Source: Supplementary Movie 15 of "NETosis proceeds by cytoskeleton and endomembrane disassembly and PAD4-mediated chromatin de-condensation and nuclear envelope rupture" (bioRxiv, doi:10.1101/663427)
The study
The authors film live human and mouse blood neutrophils (PMN) and differentiated HL-60 neutrophil-like cells (dHL60), stimulated to undergo NETosis, to describe what happens to their organelles and membranes.

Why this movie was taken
It examines the plasma membrane using soluble, membrane-impermeant fluorescent tracers of different sizes in the medium; the cells themselves carry no stated label. Top row, labelled Hm PMN (the caption says dHL-60, so the cell type is uncertain): DIC, calcein (622 Da, greyscale), 10 kDa dextran (red). Bottom row, dHL60: DIC, 10 kDa dextran (red), 70 kDa dextran (green). Spinning-disk confocal; Z = 0 µm is the coverslip surface, and the top fluorescence panels are labelled +3 µm. 4 µM ionomycin is present once its label appears; the bottom row already shows it in the first frame. Printed clocks: top -14 to 124 min, bottom -7 to 62 min (every 1 or 2 min). Zero is a cell event scored by the authors, not ionomycin addition. Scale bars 10 µm.

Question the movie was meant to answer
Does the distribution of each tracer between medium and cell change over time after ionomycin, and does it depend on tracer size?

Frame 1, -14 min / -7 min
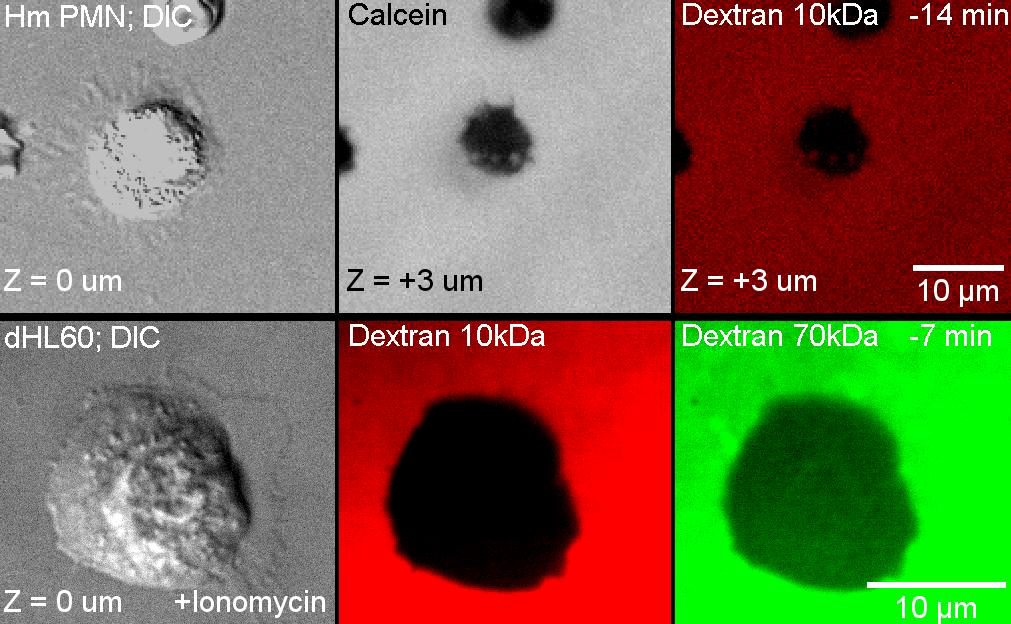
A neutrophil's plasma membrane is a lipid barrier over an actin cortex, enclosing granules and a lobed nucleus; while it is intact, hydrophilic molecules such as calcein and dextrans stay out, except for fluid taken up in endocytic vesicles. Ionomycin carries Ca2+ into the cell. In other work, this Ca2+ rise activates PAD4, which citrullinates histones and helps chromatin decondense before DNA is expelled. The tracers, from 622 Da to 70 kDa, test whether the membrane becomes leaky along the way. Small molecules entering before large ones would suggest limited pores or slow passage of larger molecules, whereas near-simultaneous entry would favour a large breach.

Both cells still hold the barrier. The upper cell, not yet marked as treated, is attached, with fine radial processes at the coverslip, and its body excludes calcein and 10 kDa dextran alike. Small spots near its edge contain both tracers, so they are probably medium in membrane folds or endocytic vesicles rather than cytosolic leakage. The dHL60 cell, already in ionomycin, is spread and granular and excludes 10 kDa dextran. Its faint, even 70 kDa signal is probably background, since a leak should admit the smaller dextran too. Ca2+ ionophore exposure has therefore not yet visibly permeabilised this cell to dextran.

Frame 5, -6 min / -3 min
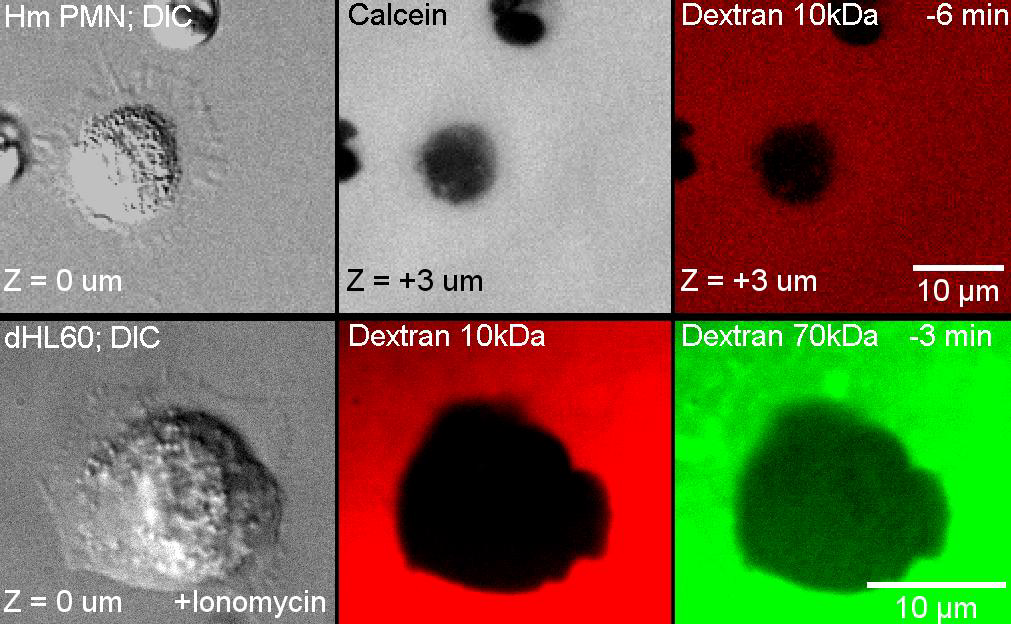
Both cells are still remodelling their cortex while the plasma membrane holds. The upper cell, still not marked as treated, flattens until little but ruffle-like ridges reaches the +3 µm plane, then rounds up again. By -6 min it shows a smooth round profile above a smaller footprint, with fine processes around it that are probably retraction fibres. Such flattening and ruffling is typical of crawling neutrophils, driven by actin assembly and myosin contraction. Its profile now looks greyer in both calcein and 10 kDa dextran; because size made no difference, this probably reflects medium above a thin cell top rather than leakage.

The dHL60 cell, in ionomycin, pushes out a broad lobe from one side, mostly between -6 and -4 min, and then holds it, while an adjacent edge becomes blurred, perhaps lifting off the glass. The cell body shifts toward the lobe, as a crawling cell led by an actin-driven pseudopod would, but most of the lobe's advance falls within two one-minute intervals, so a bleb that inflated within seconds cannot be excluded. The new lobe excludes 10 kDa dextran and carries the same faint 70 kDa signal, supporting a background origin.

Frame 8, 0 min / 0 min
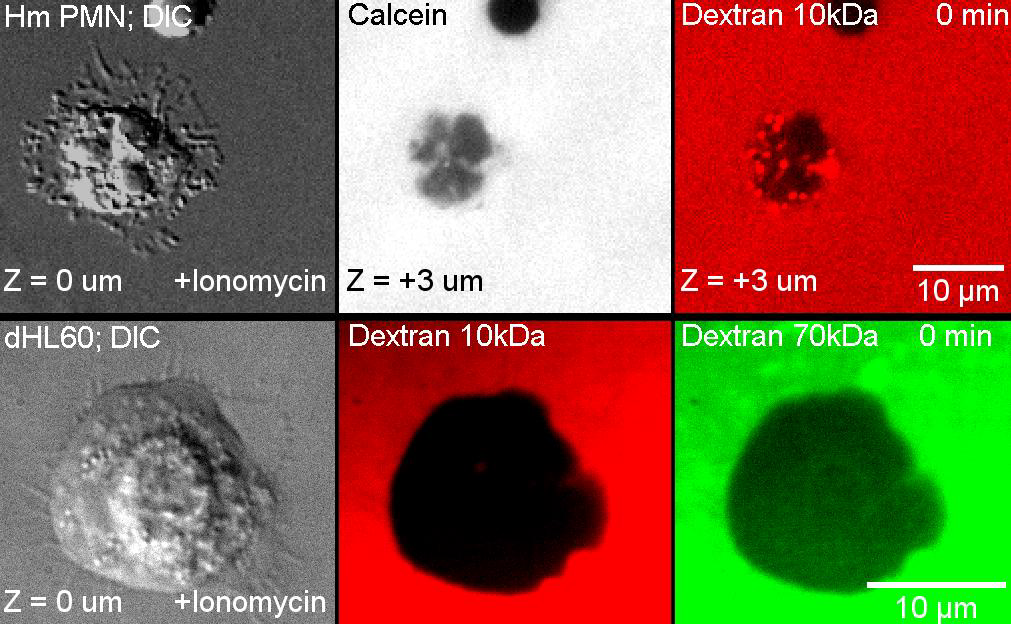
Within about 2 to 4 min of ionomycin reaching the upper cell, its surface is breaking up while the membrane still limits tracer entry. At -2 min it has a dense fringe at the glass. By 0 its processes are coarse and beaded, probably because plasma membrane is budding off as microvesicles while Ca2+ dismantles the actin cortex beneath it. In a companion film of ionomycin-treated dHL60 cells, the dots left where the cell edge had been carry a plasma-membrane marker, and these authors place actin disassembly before every other event they scored (PMC7502743). Without a marker here, fragmenting retraction fibres remain possible. At +3 µm the cell is now lobed, with calcein in the clefts and 10 kDa dextran in discrete bright spots. The tracers therefore probably occupy surface folds or vesicles, rather than filling the cytosol. The dark lobes could be nuclear lobes or surface bulges. The medium brightens at treatment, so absolute signals before and after are not comparable.

The dHL60 cell rounds its outline and extends a thin margin as a round central body, probably the nucleus, becomes clearer. It still excludes 10 kDa dextran, apart from one internal spot that persists from -1 min, perhaps an endocytic vesicle. Neither dextran floods in.

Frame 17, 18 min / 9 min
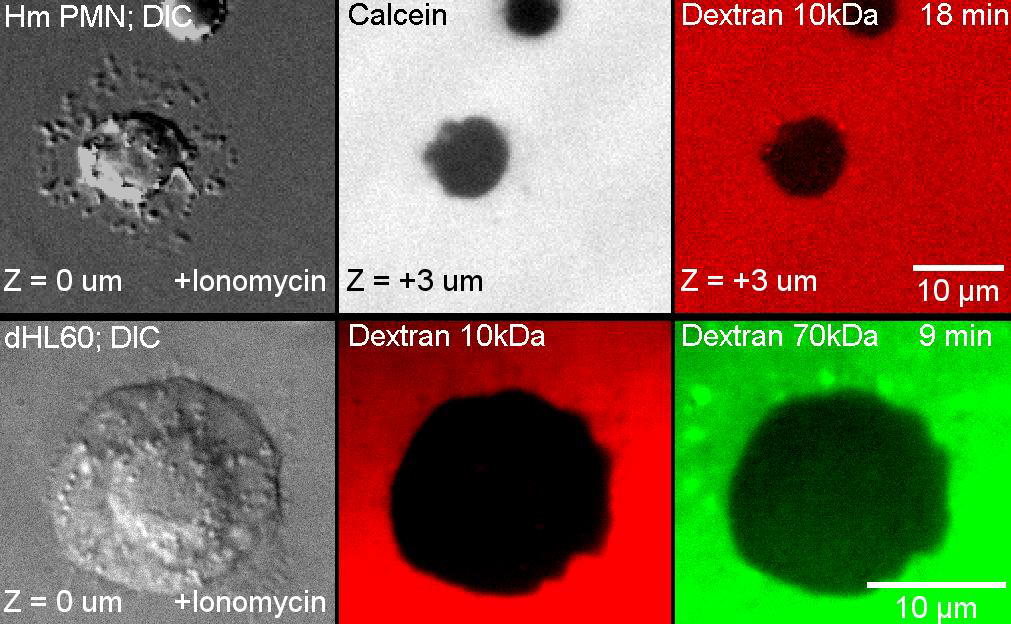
Both cells round up and smooth their surfaces after the early Ca2+ response, and neither shows clear bulk tracer entry. In the upper cell, most clefts close within about 6 min, and by 18 min the +3 µm profile is compact and nearly round, with almost no dextran spots. Medium draining from closing folds explains this better than cytosolic leakage, and makes the earlier dark lobes more likely surface bulges than nuclear lobes. At the glass, the fringe becomes scattered dots as the body contracts, consistent with shed vesicles or broken retraction fibres, probably after cortical actin disassembly. Its interior stays greyer in calcein than the neighbouring cell, so slight calcein entry cannot be excluded.

The dHL60 cell fills the notch beside its lobe by 3 min, then holds its outline while its fine edge fibres disappear. Its centre becomes smoother and less sharply bounded, perhaps an early nuclear change. It still excludes 10 kDa dextran, and its faint 70 kDa signal varies with the medium, supporting background.

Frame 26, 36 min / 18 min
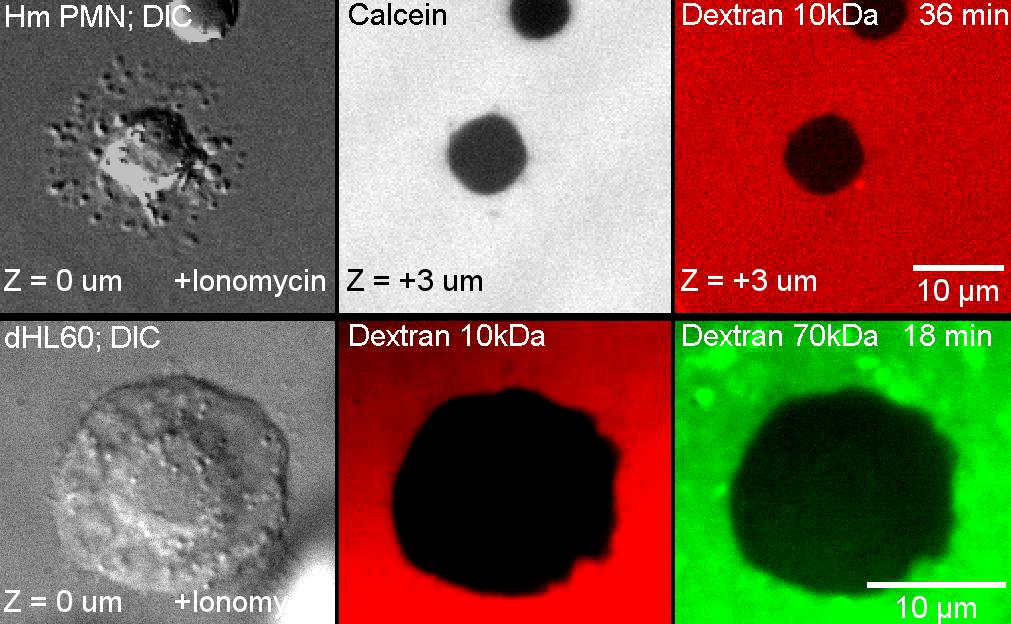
Both cells keep a sealed plasma membrane through this interval, so a sustained ionomycin response does not immediately open it, even to 622 Da calcein. The upper cell keeps contracting into a smaller, smoother profile at +3 µm. Between about 22 and 30 min, a small knob and then separate bodies appear beside it, darker than the medium in calcein and, for the clearest, in 10 kDa dextran; by 34-36 min the larger ones have gone from this plane, while a faint one remains. They are probably sealed blebs or shed vesicles, the membrane leaving where the cortex has weakened; bulges leaving the plane are an alternative. The cell's interior stays greyer in calcein than its neighbour, but it darkens slightly and then holds steady instead of filling, so that greyness is probably light from medium above and below it rather than calcein entry.

The dHL60 cell holds its spread outline, but its interior coarsens into patches and fewer distinct granules around a smooth centre, perhaps early organelle and nuclear remodelling. It excludes 10 kDa dextran, and its 70 kDa signal fades rather than accumulating, again supporting background.

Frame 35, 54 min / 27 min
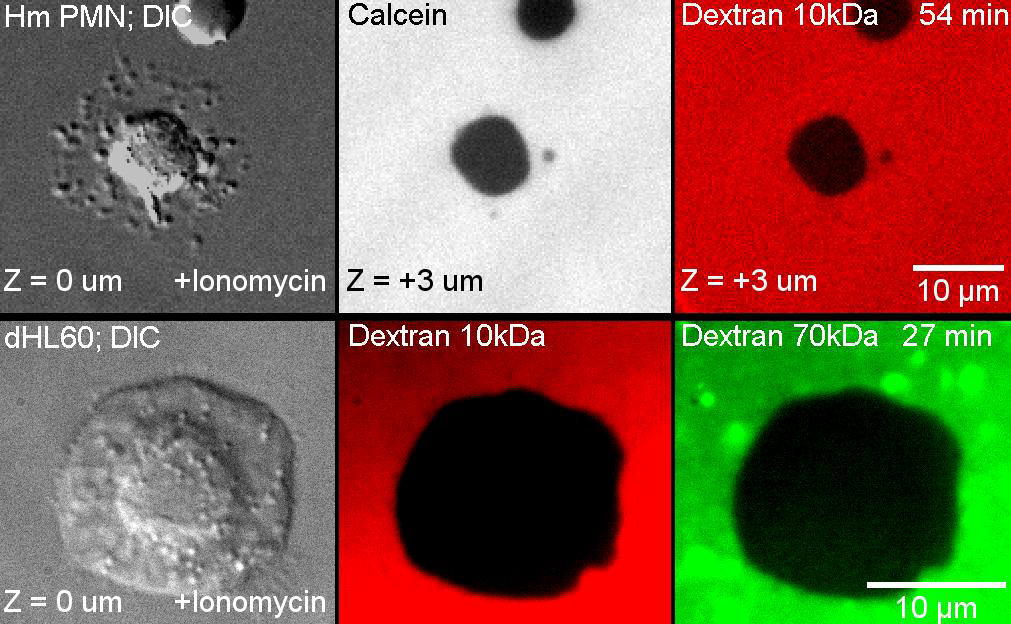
Both cells remain sealed, so the upper cell's plasma membrane has now kept out even 622 Da calcein for almost an hour of ionomycin exposure. Its contraction has largely stopped: the +3 µm profile keeps nearly the same size, and the surrounding dots at the glass stay in place. A small round body appears beside it by about 42 min, becomes more distinct and persists to 54 min, excluding calcein and 10 kDa dextran. It is probably another sealed bleb or vesicle, perhaps tethered to the cell or its remnants because it does not drift away. Membrane can thus apparently be shed without leaving a lasting hole.

The dHL60 cell smooths its ragged margin, while its peripheral cytoplasm loses its coarse patches and granules stand out around the smooth centre. This probably reflects further loss of cortical actin and internal reorganisation, although DIC cannot show whether chromatin has decondensed. It excludes 10 kDa dextran, and its interior 70 kDa signal fades further, so neither dextran is accumulating.

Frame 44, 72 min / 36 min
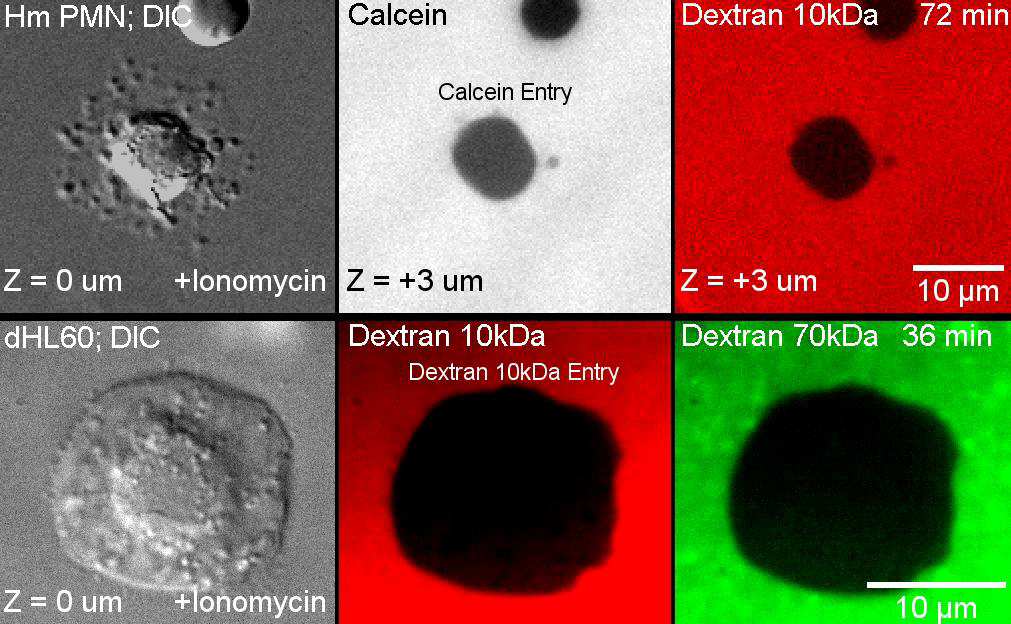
Both plasma membranes now begin to leak, and the leaks favour smaller molecules. The upper cell lets calcein in after more than an hour of ionomycin: its interior lifts from its dark baseline at about 70 min and is evenly greyer by 72 min, while its neighbour stays darker. It still excludes 10 kDa dextran, which distinguishes this change from its earlier greyness in both tracers. Its profile widens by about 5% in area from about 66 min, slightly before calcein becomes visible, perhaps because ions and water pass the membrane before larger solutes do; further rounding could also widen it.

The dHL60 cell admits a trace of 10 kDa dextran from about 34-35 min, as a faint haze on the side facing the brighter medium; small dark spots within it by 36 min are probably organelles excluding the tracer. Its 70 kDa signal does not rise. Its margin stays continuous and granules still ring its centre.

Small or sparse pores, rather than rupture, fit best, though larger tracers may simply be entering below detection. Ca2+-driven membrane damage or gasdermin D are candidates, but in inflammasome-activated neutrophils gasdermin D did not form plasma-membrane pores (PMC7200749).

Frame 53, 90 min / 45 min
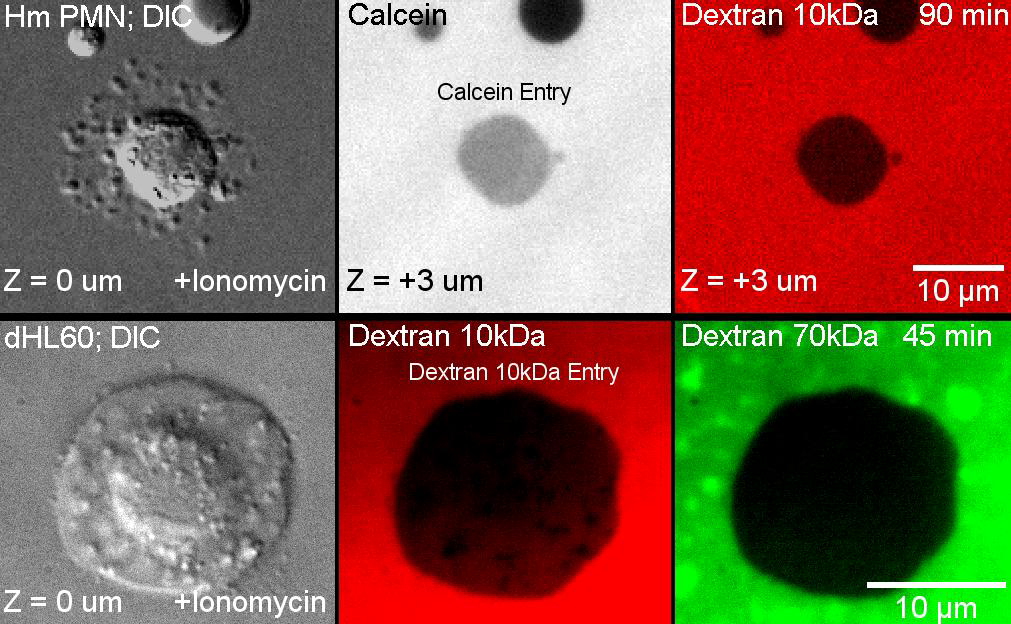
Both membranes keep leaking slowly and still sort tracers by size. Calcein rises steadily in the upper cell over 18 min to a mid-grey, still below the medium, while 10 kDa dextran stays largely excluded and the neighbour remains dark to both. A small molecule crosses a cell by diffusion within seconds, so the membrane, not the cytoplasm, must be limiting entry, as expected from sparse or narrow openings. The cell rounds slightly, perhaps with mild osmotic swelling, and the small body now appears to touch it.

In the dHL60 cell, 10 kDa dextran becomes detectable across most of the interior, outlining dark compartments, probably sealed organelles, though it remains far dimmer than the medium. Haze is stronger where the medium is also brighter, so uneven illumination probably explains that side bias better than a local entry site. The notch in its margin smooths out, and 70 kDa dextran still stays out, so this is not yet a large rupture.

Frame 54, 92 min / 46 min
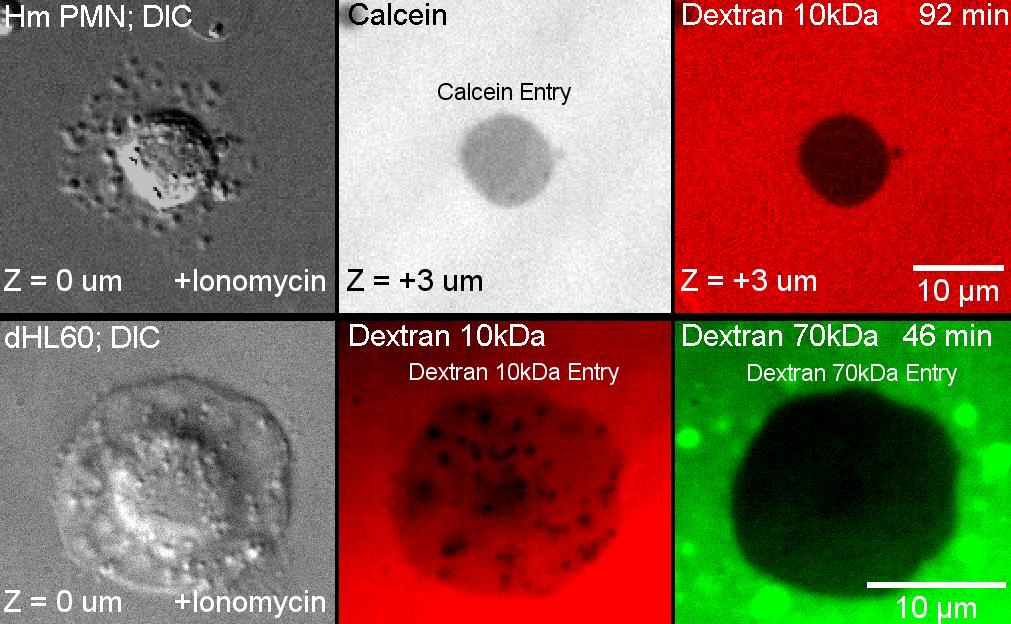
The dHL60 cell's plasma membrane abruptly becomes far more permeable, after about 12 min of slow leakage. Within one minute, 10 kDa dextran jumps to about 60% of the medium's brightness, so pores have probably widened or multiplied, or a tear has opened. In the same minute one flank of the peripheral cytoplasm loses about a quarter of its DIC shading, which suggests a lower refractive index as cytosol leaks out. A companion dHL60 film shows such fading at the moment the authors mark permeabilisation, with DNA still in the nucleus. 70 kDa dextran also rises faintly above background, matching the authors' entry label, so the opening admits both sizes but favours the smaller. Many small compartments stay dark, so organelle membranes still hold. A central patch fills less, perhaps clustered organelles or dense chromatin. The outline and granules persist, so the cell has not come apart.

The upper cell barely changes: calcein stays partly equilibrated and 10 kDa dextran largely excluded. Its smooth round neighbour, dark to both tracers at 90 min, is indistinguishable from the medium in both at 92 min, leaving a thin outline and one dense speck. It probably lysed outright, perhaps an erythrocyte losing haemoglobin; detachment leaving a footprint is less likely. Such all-at-once failure contrasts with the graded leak beside it.

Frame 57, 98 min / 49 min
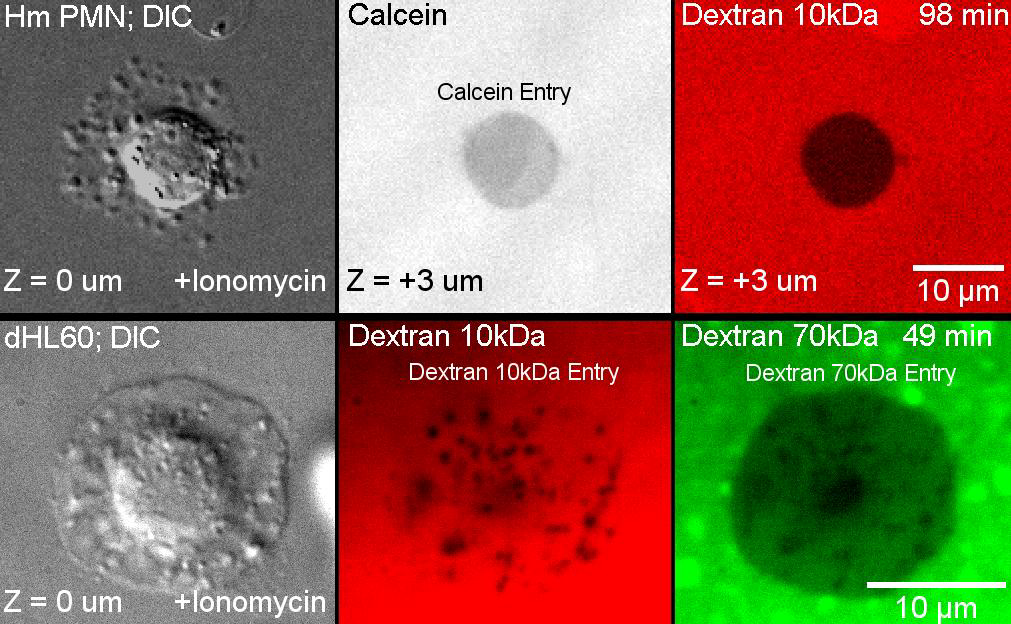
The dHL60 cell's plasma membrane now lets 70 kDa dextran build up inside. Its interior climbs over about 3 min, from barely above background at 46 min to about 40% of the medium's brightness at 49 min. Meanwhile 10 kDa dextran equilibrates by about 47-48 min, erasing the cell's edge in that channel. Free diffusion of these dextrans differs only about two- to threefold, so the slower, incomplete filling suggests openings of nanometre scale that hinder the larger molecule. A tear that partly resealed, or crowded cytoplasm, could also limit it. In DIC the periphery flattens further while granules and the round centre stand out more, consistent with soluble cytosol washing out around structures that stay. Small compartments and a central patch remain dark to both dextrans, so many organelle membranes probably still hold. The continuous margin argues against disintegration.

The upper cell's calcein keeps climbing toward the medium and its profile keeps widening, while 10 kDa dextran creeps up but stays largely outside. A large rounded region filling most of the profile holds less calcein than the crescent beside it; this is probably the nucleus or its swollen chromatin, because calcein can pass nuclear pores and should be reduced there only by volume already occupied. The membrane remains at a more selective stage.

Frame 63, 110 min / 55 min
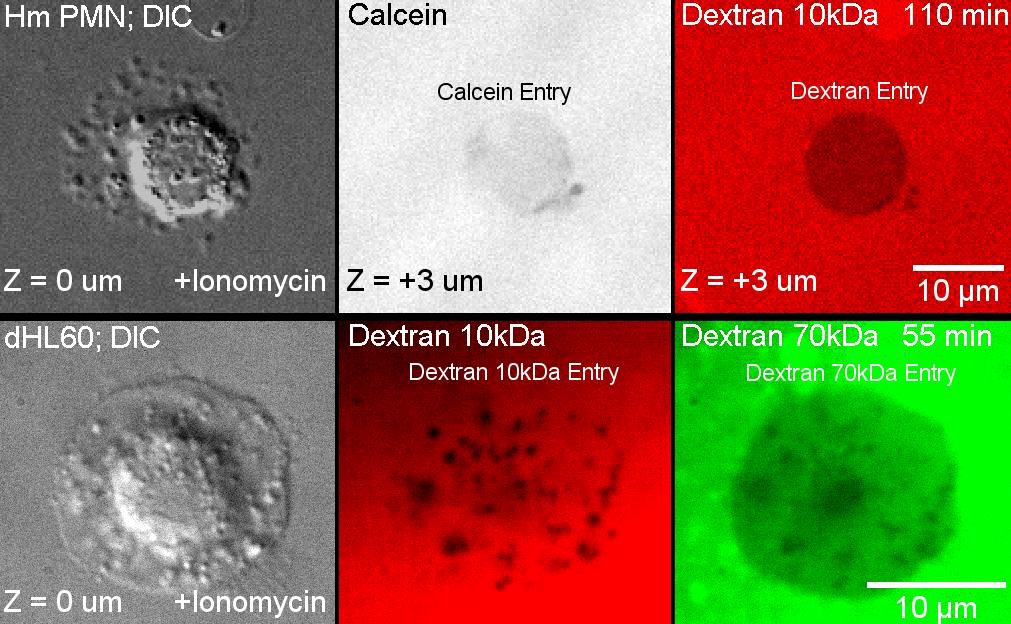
The upper cell's plasma membrane now passes 10 kDa dextran, roughly half an hour after calcein first entered. Calcein nearly matches the medium by about 106 min. The dextran interior, which had only crept upward, steepens after about 102 min and reaches roughly 70% of the medium's brightness by 110 min. Faster diffusion of calcein cannot explain so long a lag, so openings have probably widened or multiplied. The rise over several minutes argues against sudden rupture. The profile at +3 µm reaches about 12 µm across, against 10 µm before the leak, consistent with osmotic swelling or expanding chromatin, and the boundary between the calcein-poor region and the crescent fades by about 106 min, perhaps as chromatin spreads through the cell. At the glass the body becomes more compact and ring-like from about 108 min, probably as adhesion or cortical support fails. A small body and strip at its edge still exclude calcein, so they may be sealed vesicles or bulges.

The dHL60 cell holds its 70 kDa plateau through 54 min. At 55 min its interior, dark patches and medium all brighten together, while 10 kDa stays unchanged, so this is probably added background rather than a new influx. Its persistent dark compartments suggest that organelle membranes remain sealed.

